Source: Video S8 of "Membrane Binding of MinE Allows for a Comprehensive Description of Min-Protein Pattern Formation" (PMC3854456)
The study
The Min proteins help the rod-shaped bacterium place its division site at the cell centre. MinD binds the cytoplasmic membrane; MinE binds MinD there and triggers its release. In normal rod-shaped cells MinD is known to oscillate from pole to pole. The authors model these proteins in cells of different shapes and sizes and film living cells for comparison.

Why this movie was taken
To look at MinD in an abnormally thick cell. Live E. coli (strain JS964, plasmid carrying GFP-MinD and MinE under the lac promoter, induced with IPTG) were treated with A22, which destroys the MreB filaments that regulate cell-wall growth, so the cell diameter increases. Cells were imaged 2–3 h after adding A22, on an agar pad at 30°C, by confocal microscopy. Single panel; green is MinD-GFP (so labelled). Printed clock 1 to 1033 s; Methods give one frame every 3 s, and file frames appear to be repeated. Focus was readjusted by hand at irregular intervals. Scale bar 1 µm.

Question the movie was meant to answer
How is MinD distributed in an A22-treated cell, and does that distribution change over time?

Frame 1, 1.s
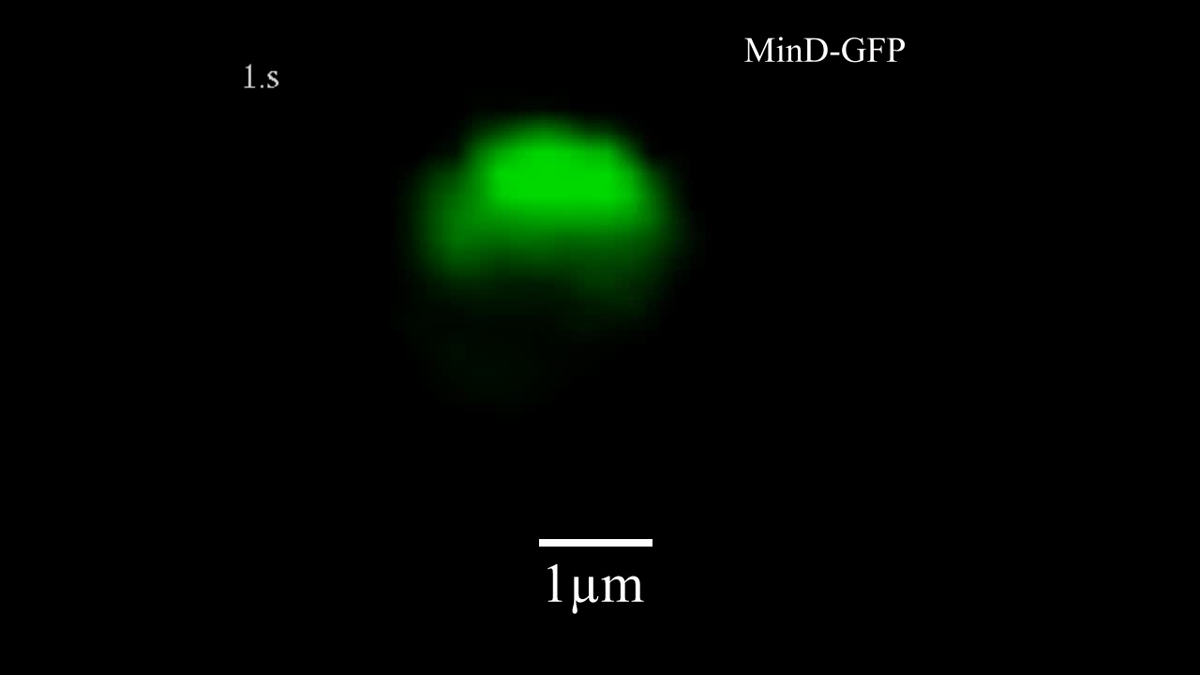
MinD has gathered on one side of this swollen *E. coli*, leaving the opposite half nearly empty. GFP-MinD is brightest in a broad cap at one end, and weaker arms reach down both flanks, as expected if it lines the curved membrane. Only a faint haze marks the far side, probably residual or cytoplasmic MinD. The signal spans about 2.5 µm in both directions, whereas a normal rod is roughly 1 µm wide, which fits a cell that has lost MreB's control of its width; without a membrane marker, its true outline remains uncertain.

From other work, ATP-bound MinD dimerizes and binds the membrane cooperatively, recruiting MinE, which stimulates ATP hydrolysis and releases MinD. Released MinD must exchange nucleotide before rebinding, so it can diffuse away and rebuild where MinE is scarce. In rods, this cycle sends MinD from pole to pole; with MinC, which MinD recruits, it keeps division away from the poles.

A rounded cell offers no strongly favoured long axis. The experiment therefore asks whether MinD still alternates between fixed ends, changes direction, circulates, or stays put. This single frame shows that MinD is polarized, but cannot tell whether the cap is stable or one moment of an oscillation.

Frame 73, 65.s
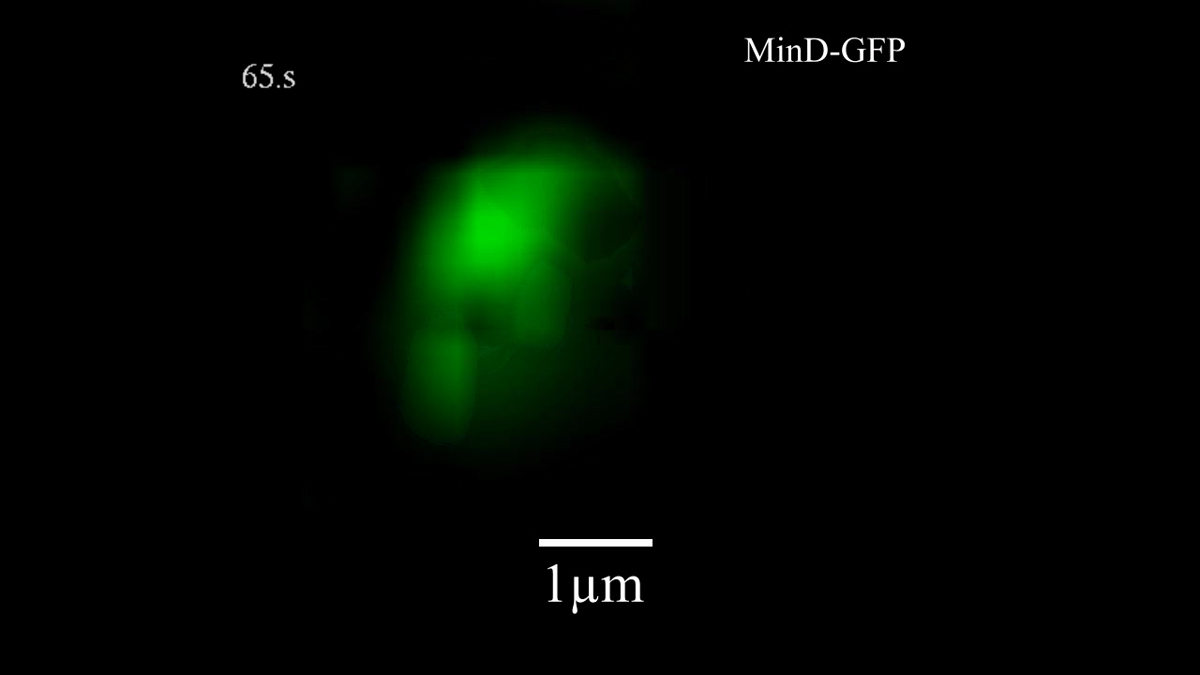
MinD is leaving its original cap and redistributing along one side of the cell, so the polarity is not fixed. The cap held its place for roughly the first 40 s, then within about 20 s it tilted toward one flank and faded at its old centre. By 65 s the opposite flank is nearly empty, while a weaker MinD patch and a diffuse haze have appeared in the previously dark half.

Probably MinE gained the upper hand at one edge of the cap and stripped MinD from there first, and the released MinD is rebinding where MinE is sparse. That would make the retreat lopsided rather than symmetric about a long axis. Refocusing could dim the signal, but would not easily shift it to one side; the new patch's sharp edges look like compression.

The haze now suggests a cell about 3 µm long, so my earlier 2.5 µm underestimated it and a modest long axis may exist. Whether MinD will form a full opposite cap is still open.

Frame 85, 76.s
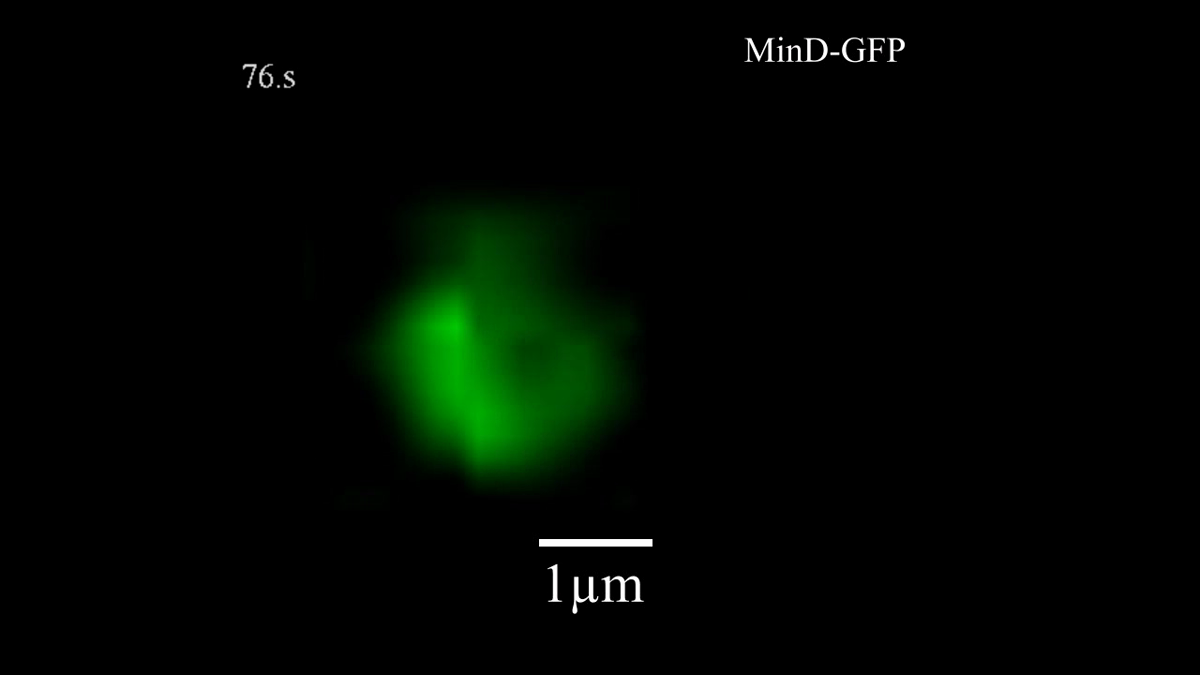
MinD has largely switched ends: the original cap is now a faint remnant, and MinD lines the formerly empty half in a lopsided U, strongest along one flank and weaker up the other. The flank patch seen at 65 s strengthened while the old cap faded. By 72-74 s the two zones coexisted with the new one brighter, and by 76 s the new zone dominated. The patch was therefore a real seed, even if compression sharpened its edges.

Because one zone grew as the other dimmed, with little bright signal sliding between them, MinD probably crossed mostly through the cytoplasm and rebound cooperatively at the seed. A focus change could dim the old cap, but would not readily build a new one opposite.

The old cap lost its outer rim first, leaving an inward spot. In rods MinD usually retreats toward the pole, so MinE may be clearing this broad cap differently, or the spot is membrane above or below focus. This is one reversal; repetition and a fixed axis remain untested.

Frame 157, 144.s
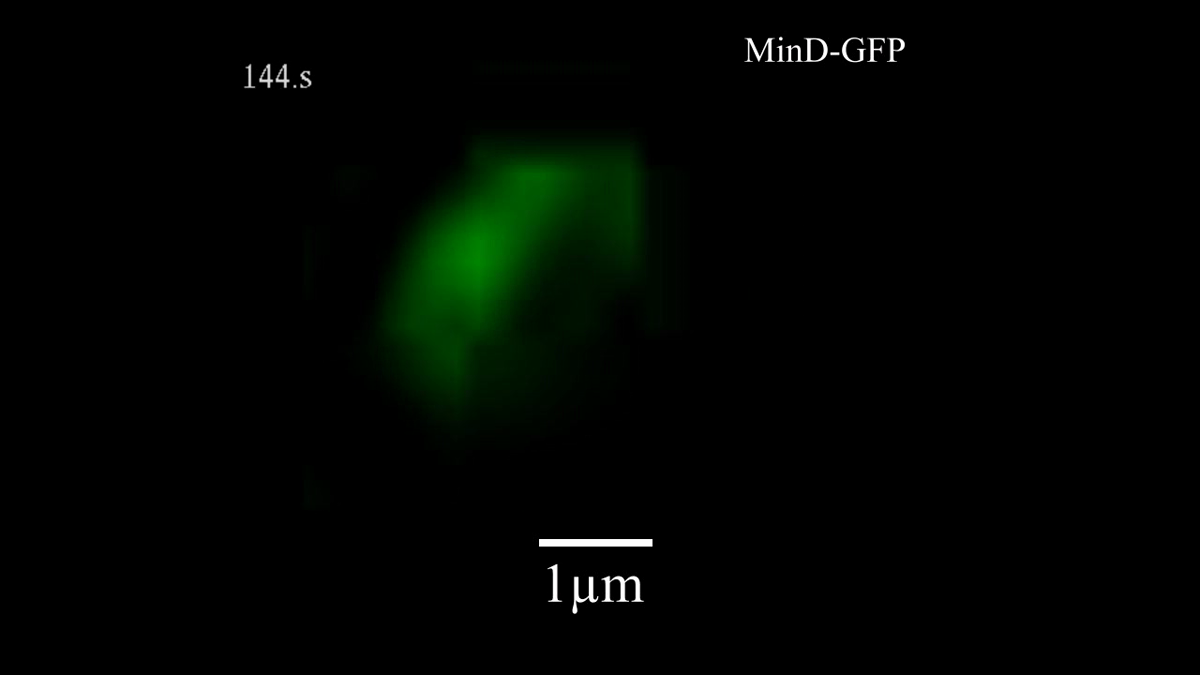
MinD has swung back toward its original end, this time as one zone travelling around the cell edge. The old cap's remnant was essentially gone by 87 s, and MinD then concentrated into a bright cup at the new end through about 98 s. The cup's weaker arm faded first, by 110-121 s, leaving an arc on the flank already favoured at 76 s. Between 121 and 144 s this arc moved rapidly toward the original end, where dimmer MinD now reaches the far shoulder.

Probably MinE stripped the trailing edge while MinD rebound ahead of it, so the zone could move without individual molecules sliding that far. The dimming may reflect more MinD in the cytoplasm, though refocusing could also cause it.

Whereas the first switch looked like fade-and-seed, this one kept a continuous band. Returning by that favoured flank argues against steady one-way circulation and suggests a bent back-and-forth path. The switches are roughly 70 s apart, but one return does not establish a period.

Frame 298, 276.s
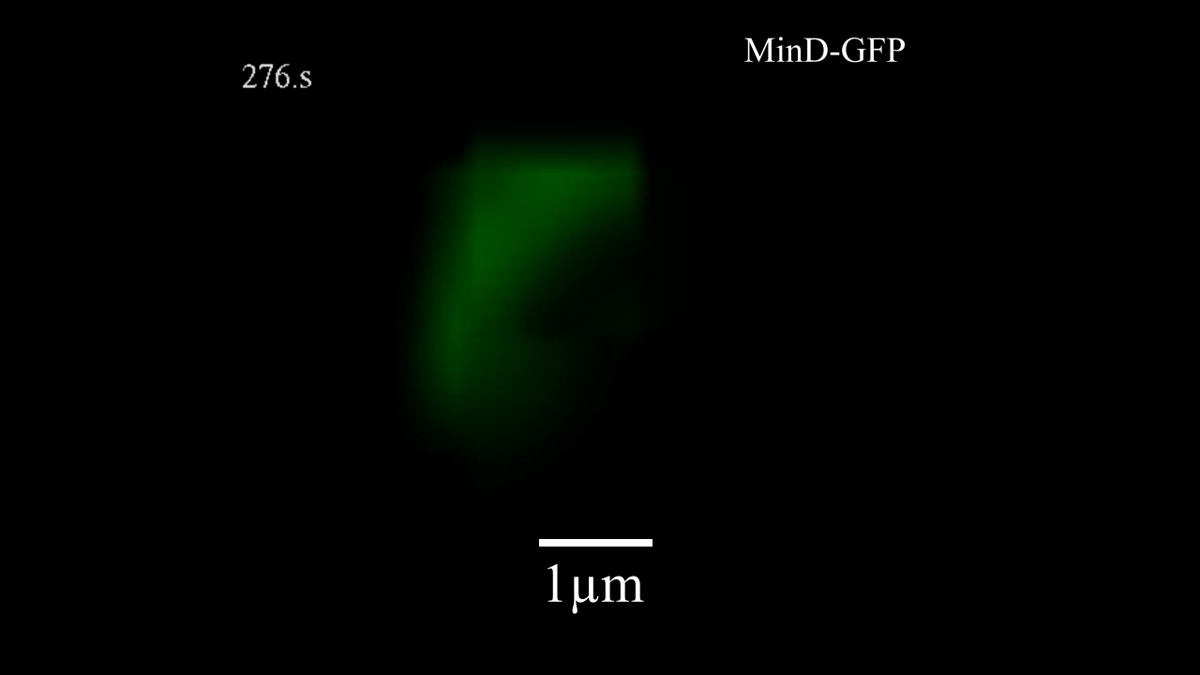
MinD rebuilt its cap at the original end, kept it for at least 90 s, and is now leaving along the same flank by which it returned. The cap was bright by 166 s and still there at 255 s, although its peak drifted toward the far shoulder around 210 s and then back. Between 233 and 255 s the far arm weakened while the favoured flank filled. By 276 s MinD forms a dim arc from the old cap toward the opposite end.

Probably MinE gained ground first on the far shoulder, so MinD persisted or rebound along the other side. Reusing this flank strengthens the bent back-and-forth reading over steady circulation.

This stay outlasted the earlier switch spacing, so about 70 s is not a regular half-period. MinD also dimmed in transit at 144 s and then recovered, consistent with temporary release into the cytoplasm. The cap's gradual fading before this departure could instead reflect bleaching or focus drift. Arrival at the opposite end is not yet visible.

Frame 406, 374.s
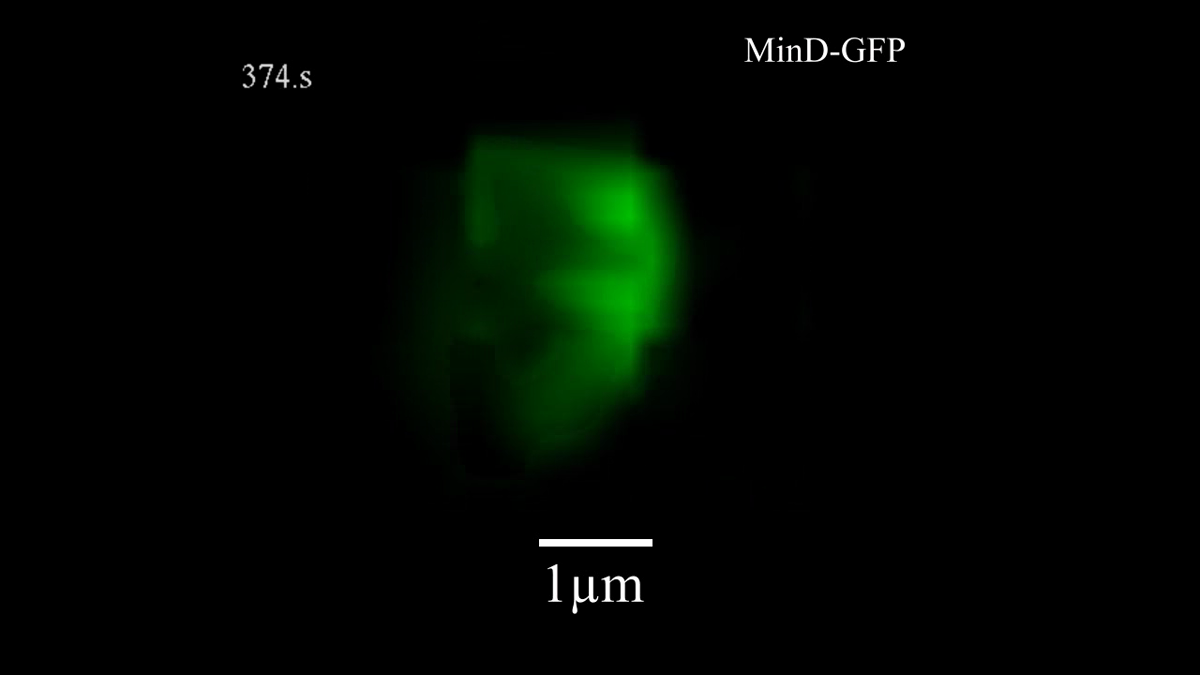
MinD completed the crossing to the opposite end, stayed there for over a minute, and has now moved onto the flank it had not used for its earlier journeys. By 294 s the arc had condensed into a compact cup on the favoured-flank side of that end, and it brightened through 327-342 s. By 359 s the cup was dimming and faint MinD was spreading back toward the original end. At 365 s the cup had arms on both flanks and haze filled much of the cell; by 371 s MinD lay mainly along the other flank, and at 374 s it lines that flank from the far shoulder down toward the cup's former site, leaving the favoured flank almost empty.

Probably MinD built up slowly until MinE overtook it, and the released MinD then rebound on the membrane with least MinE. The whole in-plane signal rose by nearly 30% in one step at 365 s, too fast for new protein, so refocusing probably contributed; it would hardly swap flanks.

This corrects my fixed, bent back-and-forth path: since 255 s MinD has gone partway around the cell, opposite in sense to its earlier return. The axis is evidently changeable, though one arc does not show sustained rotation. The recovered brightness also argues that the dimming at 276 s was partly focus drift rather than mainly bleaching.

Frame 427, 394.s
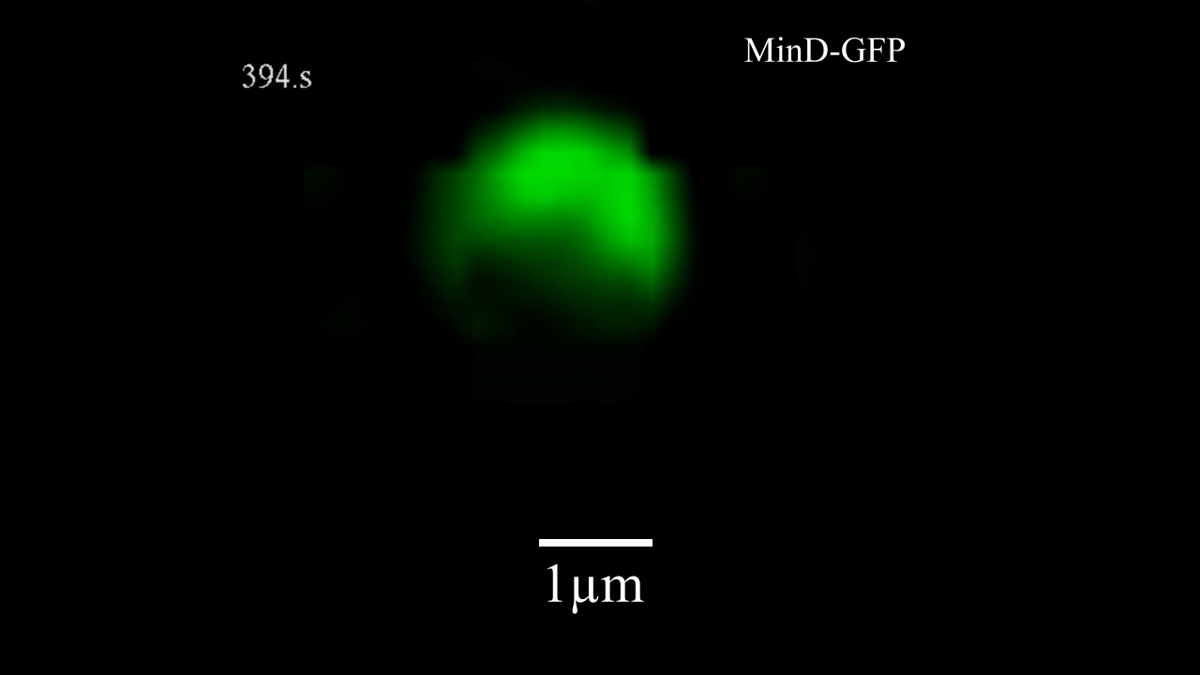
MinD is closing its zone back over the original end, completing a circuit of the cell edge. Since leaving that end after 255 s, MinD has passed along the favoured flank, paused at the opposite end and returned along the other flank, about 140 s in all. The tail near the opposite end was lost first, largely by 381 s, while a weak arm spread over the original end to its other shoulder. The flank stayed brightest until about 385 s. MinD then built up at the original end and the flank's trailing tip shortened, so by 394 s the peak sits in the cap.

Probably MinE, unseen here, trimmed the trailing edge while released MinD rebound cooperatively ahead. The overall brightening fits renewed membrane binding, though refocusing could contribute.

This strengthens the changeable-axis reading, but the long pause and the earlier reversed path argue against steady rotation. A return by a different flank, within an otherwise end-to-end oscillation, would look similar.

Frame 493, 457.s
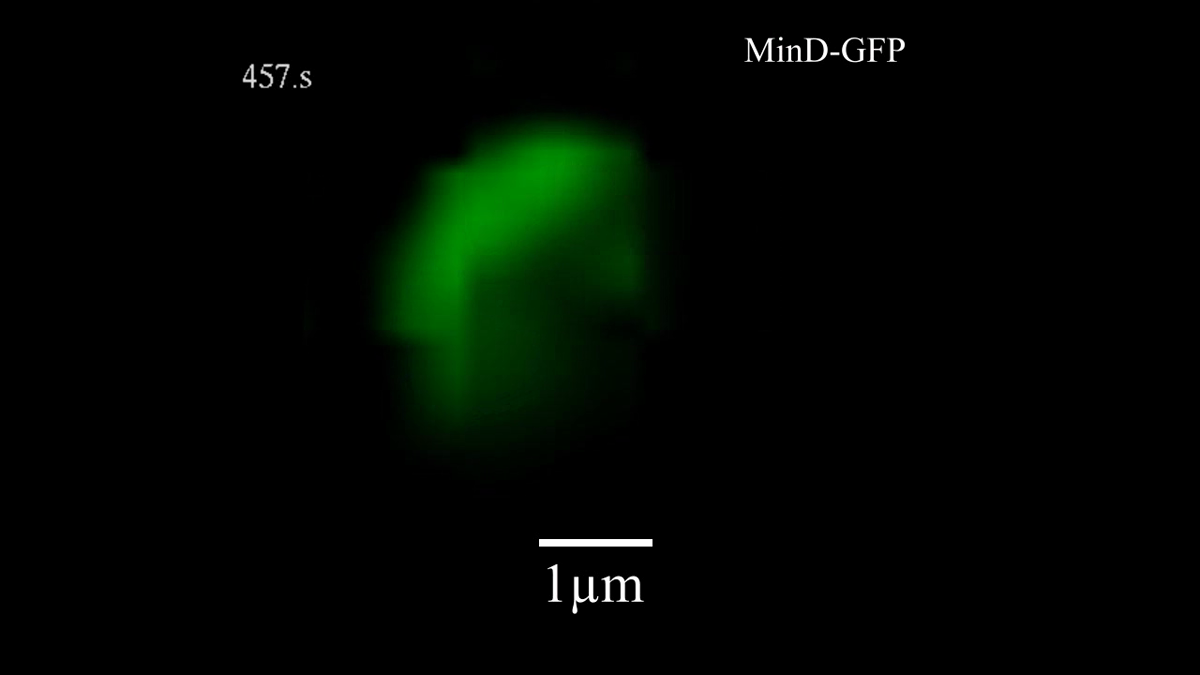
MinD is leaving the original end again, along the favoured flank, so it has kept the same sense of travel around the cell edge since about 255 s. The cap stayed bright through 445 s, but its balance shifted first: the trailing flank was still strong at 415 s, then weakened from 427 s and was almost empty by 445 s, while a patch on the favoured flank strengthened and lengthened. Within the next 12 s MinD dimmed sharply into an arc running down that flank, with haze reaching into the opposite half.

Probably MinE stripped the trailing arm while MinD rebound ahead, until release outpaced binding. The dimming with added haze fits MinD entering the cytoplasm, as in earlier crossings, though refocusing could contribute.

This strengthens the case for circulation that I doubted at 394 s, but its pace is uneven: slow at the ends, fast between. Similar departures near 65, 276 and 457 s suggest a rough three-minute cycle. The first included a reversed return, so the path can vary.

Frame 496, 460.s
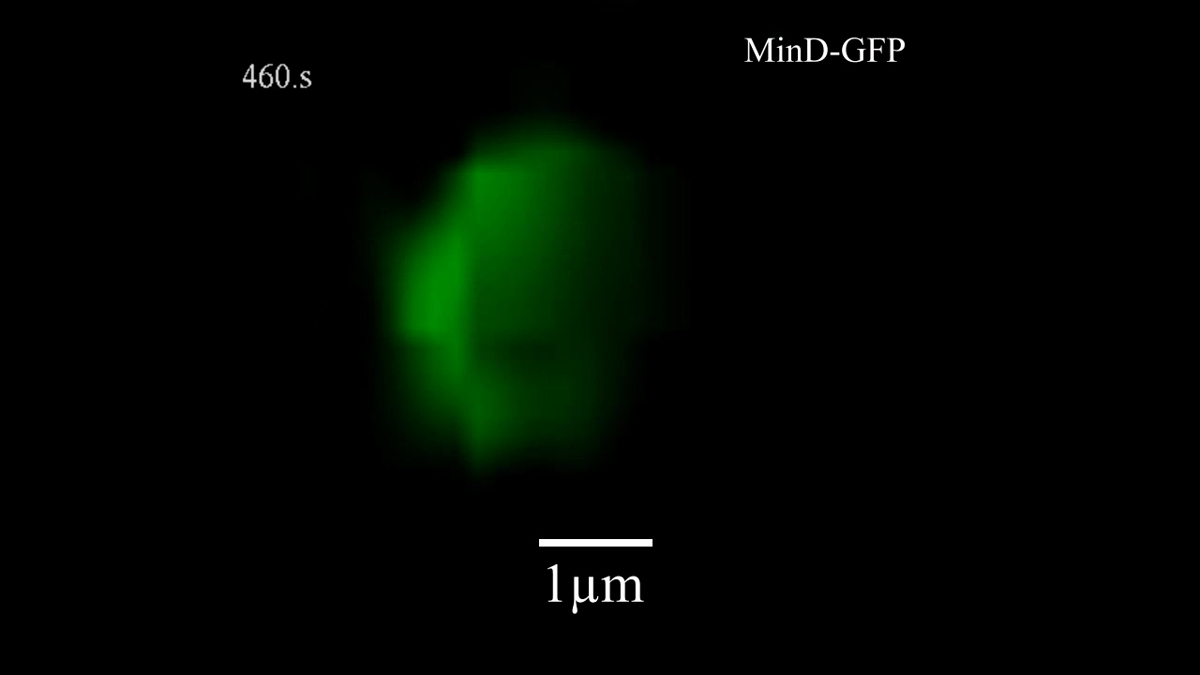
MinD is vacating the original end and moving down the favoured flank, in a step completed within about one 3 s acquisition interval. The cap lost most of its brightness at its centre and far shoulder, and the small remnant on the other flank disappeared. MinD is now strongest midway along the favoured flank, with a dim extension curving into the opposite end.

Loss behind and gain ahead continue the sense of travel seen since about 255 s. Probably MinE is releasing MinD from the trailing membrane, while freed MinD rebinds ahead. In other work, cytoplasmic MinD diffuses fast enough to cross a cell this size in about a second, so supply from the cytoplasm could explain such a quick step. The haze across the interior fits that, though it could also be membrane out of focus. Refocusing might dim the cap, but would less readily extend the arc.

MinD has not yet formed a cap at the opposite end.

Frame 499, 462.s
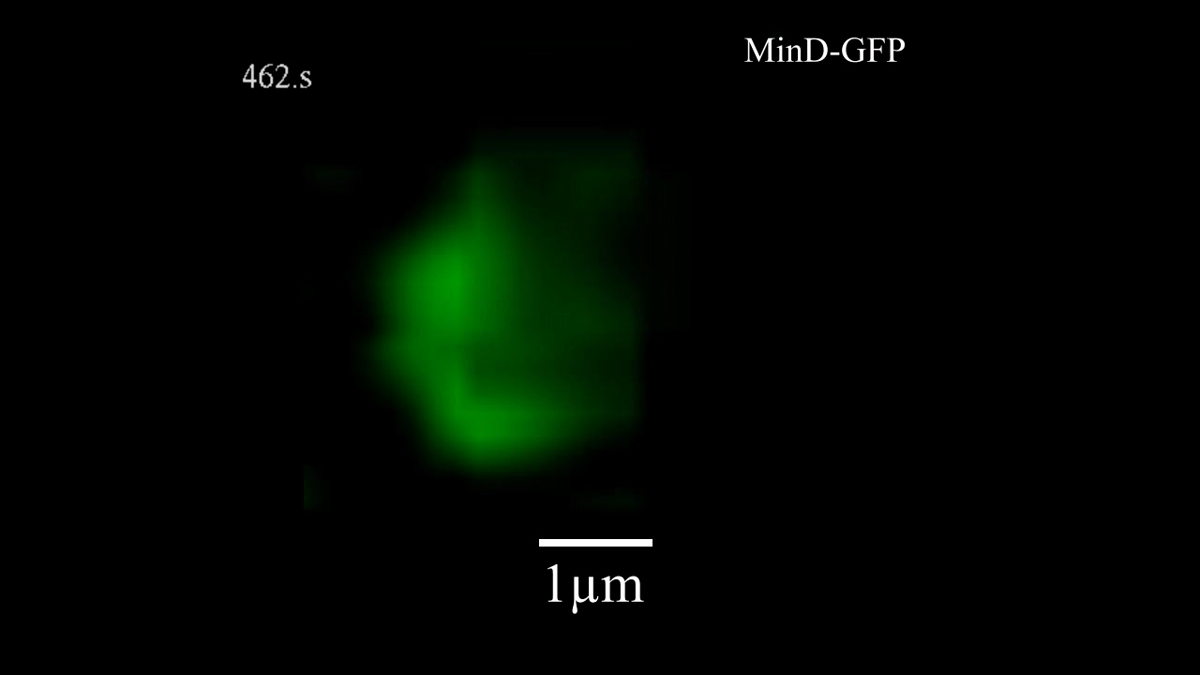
MinD has now nearly cleared the original end and is building up at the opposite end, within about one acquisition interval. The last broad patch on the old cap has faded to a thin tail, while the dim extension seen at 460 s has brightened into an arc that curves from the favoured flank partway across the opposite end. The mid-flank zone stayed bright and hardly moved.

Loss at one end and gain at the other, around a nearly stationary flank peak, suggests that MinD is being released and rebound rather than sliding as a block. The interior haze has not measurably changed since 460 s, which would fit release and recapture roughly balancing, with cytoplasmic MinD passing between them, although part of it could be membrane out of focus. MinD probably added where a little was already bound, through cooperative binding, leaving the other flank nearly empty.

The sense of travel since about 255 s continues, but the new cap is still one-sided.

